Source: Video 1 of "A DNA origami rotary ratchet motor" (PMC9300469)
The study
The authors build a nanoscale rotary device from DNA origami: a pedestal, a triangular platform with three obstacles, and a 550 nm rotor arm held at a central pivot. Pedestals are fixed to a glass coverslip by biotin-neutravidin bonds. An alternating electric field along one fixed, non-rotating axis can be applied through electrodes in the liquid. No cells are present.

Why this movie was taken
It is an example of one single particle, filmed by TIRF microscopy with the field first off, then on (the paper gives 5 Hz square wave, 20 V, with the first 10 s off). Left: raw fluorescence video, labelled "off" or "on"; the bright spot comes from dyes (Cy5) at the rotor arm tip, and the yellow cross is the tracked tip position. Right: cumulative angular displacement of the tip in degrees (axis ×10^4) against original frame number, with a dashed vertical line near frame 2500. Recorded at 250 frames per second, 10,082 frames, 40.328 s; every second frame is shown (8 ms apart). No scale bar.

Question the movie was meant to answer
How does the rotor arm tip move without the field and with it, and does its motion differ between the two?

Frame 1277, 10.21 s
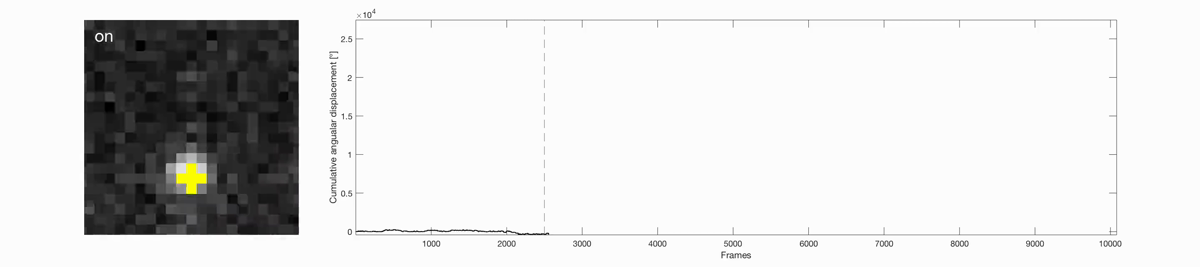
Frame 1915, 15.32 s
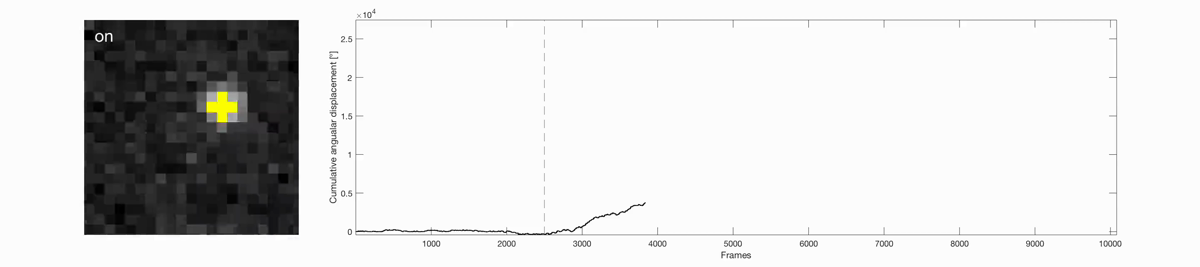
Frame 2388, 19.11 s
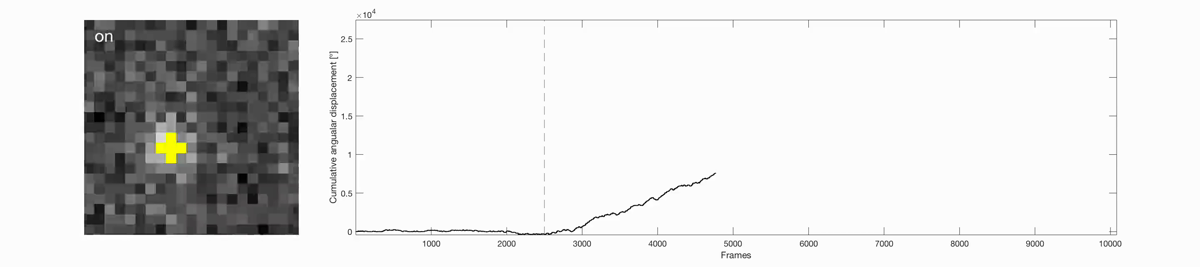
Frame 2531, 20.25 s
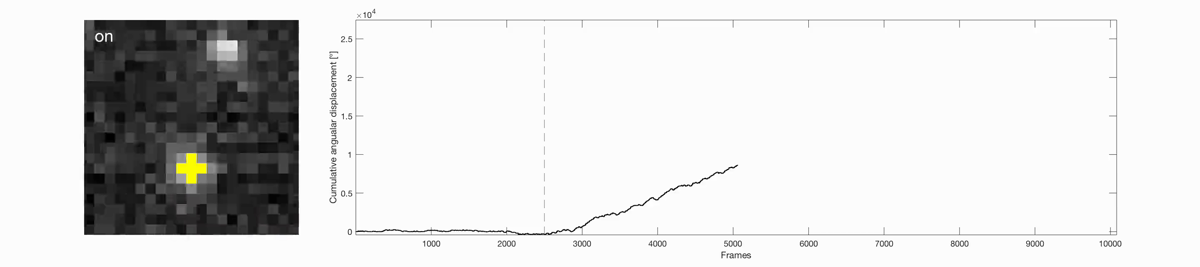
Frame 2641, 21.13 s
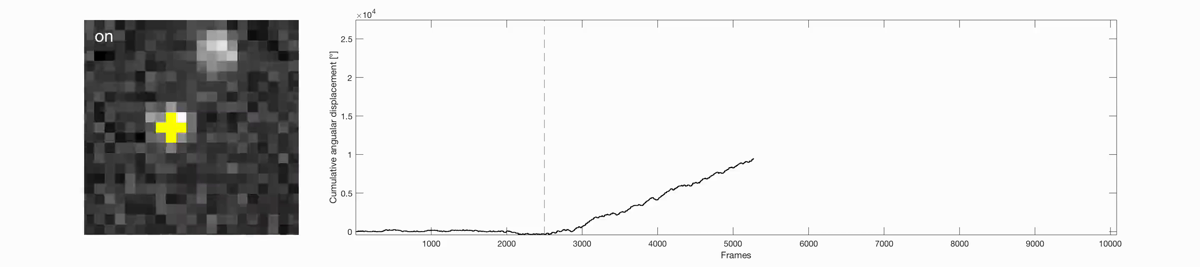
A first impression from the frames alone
Several driven stalls find the arm parked near the lesser undriven resting angle. At 8.06 s, undriven, the tip sits at an intermediate angle about 90° from one main side. Under drive it is found at almost the same place at 11.52 s (just after the slip near 11.4 s), 20.73 s (during the 20.7-20.85 s near-stall) and 21.13 s (during the near-stall at 21.1 s). Those three views fall at similar 5 Hz phases, when the tip is usually on the next favoured side. Inference: the intermediate angle is a real local minimum that catches incomplete forward swings, so some empty cycles are failures to finish the first half-swing rather than full swings out and back. At 38.02 s the tip is also on this side but at a different phase and while the motor is advancing, so the match is not exclusive.

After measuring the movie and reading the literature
Some wasted motor cycles are half-finished swings
In one DNA motor, when the arm is still at a resting place halfway through its swing as the field is about to reverse, that field cycle usually gives no turn (10 of 13 cases), which accounts for some but not most of the wasted cycles.

What could not be shown comes first. This is one motor with 13 key samples; four other movies gave no clear repeat; the effect is not significant in the second half of the run, when the spot has dimmed and the plotted curve drifts against the video; and cause was not tested.

The arm of this DNA motor is driven by a field that flips direction along one axis at 5 Hz, and it gains a full turn in only about half of the field cycles (72 productive, 69 empty and 3 backward of 144). The first reader proposed that some wasted cycles are swings caught part-way, at an angle that is also a resting place without the field. I re-measured the tip in every available frame and find this supported for some cycles.

Without the field, the tip rests mainly at lower left (about 125° on screen, 54 of 138 samples), at the top (about 279°, 38) and at a third place on the left between them (198°, 37), with nearly empty gaps on both sides. With the field on, the left site keeps its angle (200-205°) and is occupied mostly in the half-cycle when the arm travels from lower left to top. The reader's four main views lie within 6° of it; the 38.02 s view, at 182°, does not, and the 11.52 s view lies in a productive cycle.

Early in the half-cycle the left site is visited equally in productive and empty cycles (17 and 19 samples), so it is an ordinary waypoint. Late in the half-cycle the outcome separates: 10 of 13 arms still on the left gain less than half a turn, against 28 of 71 at the top (p=0.016), and none of 139 shifted pairings equals the real difference. A similar site on the right does the same for the return swing: 17 of 19 late-right cycles fall short, against 31 of 63.

Only 10 of 39 late samples in empty cycles are at the left site; 28 are at the top. Some of those began from an unfinished return swing, but full out-and-back cycles are not excluded.

The source paper reports six resting positions, trapping between obstacles and fewer than one turn per cycle, and sketches the six-minimum landscape under drive, but explains operation with two minima. A 2024 paper on a two-minimum rotor describes idle cycles from failing to escape a minimum before the field switches. The mechanism is known in kind; what remains new is part-way capture at an extra minimum, seen cycle by cycle.

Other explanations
1. A completed forward swing that then returns the same way: not excluded and probably also present. Of 39 late samples in empty or negative cycles 28 were at the top and only 10 at the left site. Some of the top ones began from an unfinished return swing at the right site (6 of 7 such starts gave net <0.5, against 2 of 21 starts from the main site). That this rival explains ALL empty cycles: about 15%.
2. The 200° position is slow viscous passage, not a minimum: disfavoured, because the undriven peak has the same angle and clear gaps. About 7%.
3. Artefact (integer-pixel cross, neighbouring bright spots, unwrapping error): the subpixel refit agrees with the cross (median offset about 0.05 px) and the plot-only net turn needs no unwrapping. But the plot drifts against the video after about 26 s and its curve is smoothed over about 53 ms. About 5%.
4. The site is passed equally in productive and empty cycles (the stated refuter): true early, false late in the pooled data.

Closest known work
NEAREST: PMC11066961 (Nano Lett 2024; opened by keyword passages): a DNA origami rotor under a non-rotating switching field. It names idle cycles, estimates about 39% at its best speed, and says an arm that does not escape the higher minimum before the next switch may undergo an idle cycle. SAME: a missed cycle comes from failing to escape a minimum before the field switches. DIFFERS, and all that is left as new: that rotor has two intrinsic minima and the arm stays at its start, whereas here the arm has gone part-way and sits in an extra minimum, read from single cycles of one motor. PMC9300469 (source, opened): supplies the six minima and trapping between obstacles, not the cycle-by-cycle link. PMC4788491 (abstract only): undriven rotary DNA device with dwells at docking sites; no drive.

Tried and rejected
Reading every or most empty cycles as left-site failures: rejected, only 10 of 39 late samples in empty cycles are there and 28 are at top. Reading the -70° points in empty cycles as full backward swings: some cycles start at the right site after an unfinished return swing, so part of them are short steps back. Deciding forward or backward arrival at top from the plot: ambiguous (16 forward, 6 back, 6 ambiguous; a check gives another split). Early occupancy as a predictor: no effect. Repeat in Videos 2, 5, 6, 7: locking R 0.31 in Video 2 and few samples per state elsewhere. Wording of the first reader: 'lesser' site holds 27% undriven, and frame 1441 is not in an empty cycle.

